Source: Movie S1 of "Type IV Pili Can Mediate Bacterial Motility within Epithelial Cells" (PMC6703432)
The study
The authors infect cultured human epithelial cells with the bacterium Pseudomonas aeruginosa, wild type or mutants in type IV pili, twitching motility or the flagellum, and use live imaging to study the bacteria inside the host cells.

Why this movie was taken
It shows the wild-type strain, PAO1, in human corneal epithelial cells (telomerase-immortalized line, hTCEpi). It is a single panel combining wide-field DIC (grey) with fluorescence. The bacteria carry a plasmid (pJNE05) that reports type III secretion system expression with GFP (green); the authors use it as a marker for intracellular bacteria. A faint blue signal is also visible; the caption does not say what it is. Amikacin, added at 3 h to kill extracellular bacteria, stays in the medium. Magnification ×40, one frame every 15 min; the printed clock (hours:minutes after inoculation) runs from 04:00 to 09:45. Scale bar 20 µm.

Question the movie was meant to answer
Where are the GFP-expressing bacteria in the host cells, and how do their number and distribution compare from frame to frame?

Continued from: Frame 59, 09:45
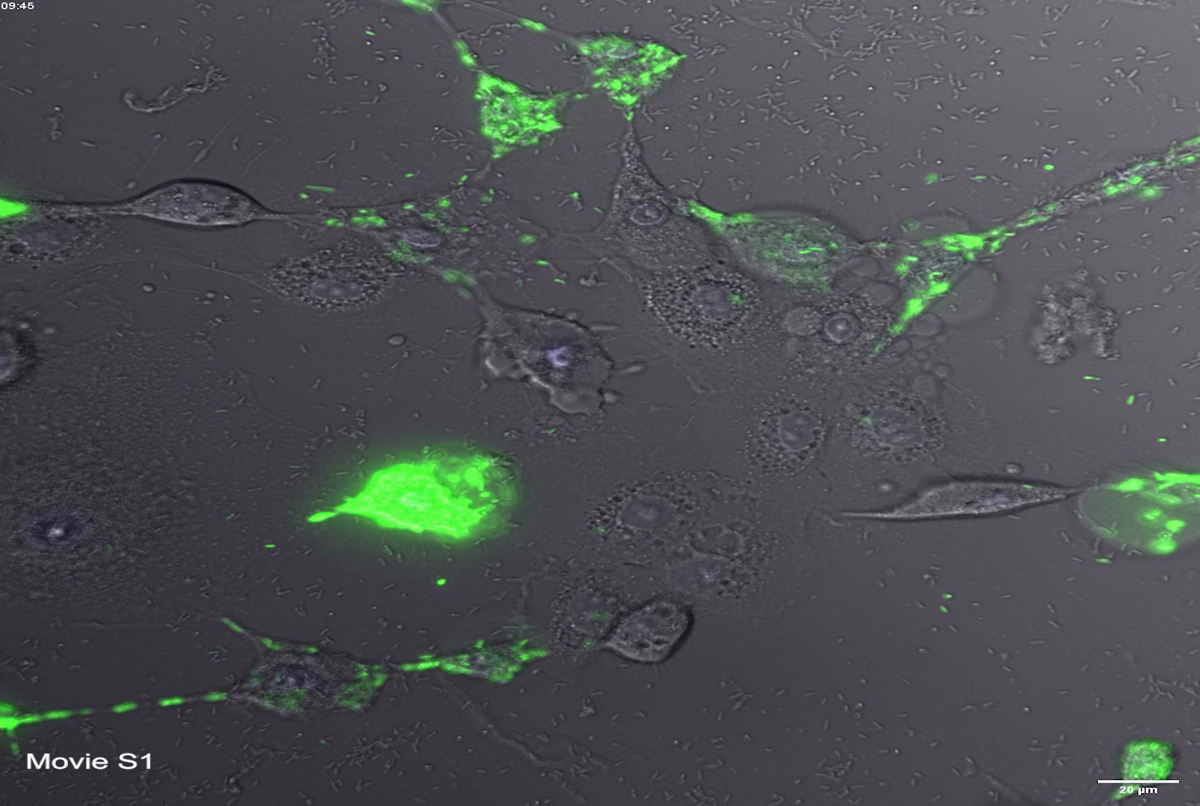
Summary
*P. aeruginosa* survives inside corneal epithelial cells while amikacin acts mainly outside, and bacteria that switch on type III secretion genes carry GFP. At 04:00 few hosts held GFP-positive rods. By 05:15 several carried rods through their bodies and processes, and by 07:00 the stellate cell and upper hosts were packed. The earliest rise was too steep for division alone, so reporter brightening and replication probably both contributed.

Infected hosts retracted or blebbed, plausibly because injected effectors disrupted actin and adhesion. GFP rods lay in or against a bleb on the upper-right elongated cell by 05:00, crowded the stellate cell's bulge by 07:00 and scattered through the right-edge balloon by 08:15, changing places in both later swellings. After about 07:15 redistribution and host damage outpaced growth.

Cells with little visible GFP also deteriorated: a central cell retracted by 06:15, blebbed, then flattened by 07:30. A thin, granular cell lost its vesicles by 05:45, probably through membrane failure; GFP around it rose until 06:45 and then levelled off. Many other vesicle-rich cells stayed nearly GFP-free.

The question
GFP-expressing bacteria occupy much of the host cell: mostly margins and processes first (04:00–04:30), whole cell bodies by 05:15–07:00, and some blebs from about 05:00, most clearly after 07:00. They are mostly dispersed, fitting cytoplasmic spread; in the companion movie, twitching mutants instead stay in compact aggregates, which points to pilus-driven spread. The field's GFP-bright area rises steeply until about 07:15, then falls by about an eighth by 09:45. The upper hosts lose about a quarter from their peaks, while the small lower cell keeps gaining until 09:00. Glare prevents counting in the stellate cell. Rods shift between frames, most clearly in blebs from 08:15, but barely in the thin, granular cell.

The movie answers partly. Spread and increase are clear, but GFP mixes number with expression, no membrane marker confirms compartment, and 15-minute sampling cannot separate twitching from swimming or host transport.

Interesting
Host death and visible bacterial load are uncoupled. The central cell and a vesicle-rich cell (09:30–09:45) collapsed with very few GFP rods, while packed upper hosts persisted. In other work, ExoS from intracellular bacteria delays lytic host death (PMC8853526), whereas bacteria lacking type III secretion, held in vacuoles, still kill corneal cells (PMC10597407). GFP-negative bacteria could therefore be responsible; bystander injury is another option. I am confident of the mismatch, not its cause. A constitutive bacterial label, a permeability dye and effector mutants would test it.

Bacteria enter blebs unequally. The triangular cell's large blebs showed no bright rods until about 08:45, whereas the stellate and right-edge swellings filled. A narrow neck or a cortical actin barrier might exclude rods. I am moderately sure of the difference; fast confocal imaging with membrane and actin markers, using motility mutants, could test it.

A GFP bead at the tip of the stellate cell's process ended up beside a neighbour's nucleus by 07:00, and the process was gone by 07:45. This could be direct cell-to-cell passage or mere overlap. Confidence is low; z-stacks with a membrane label on each cell would decide.

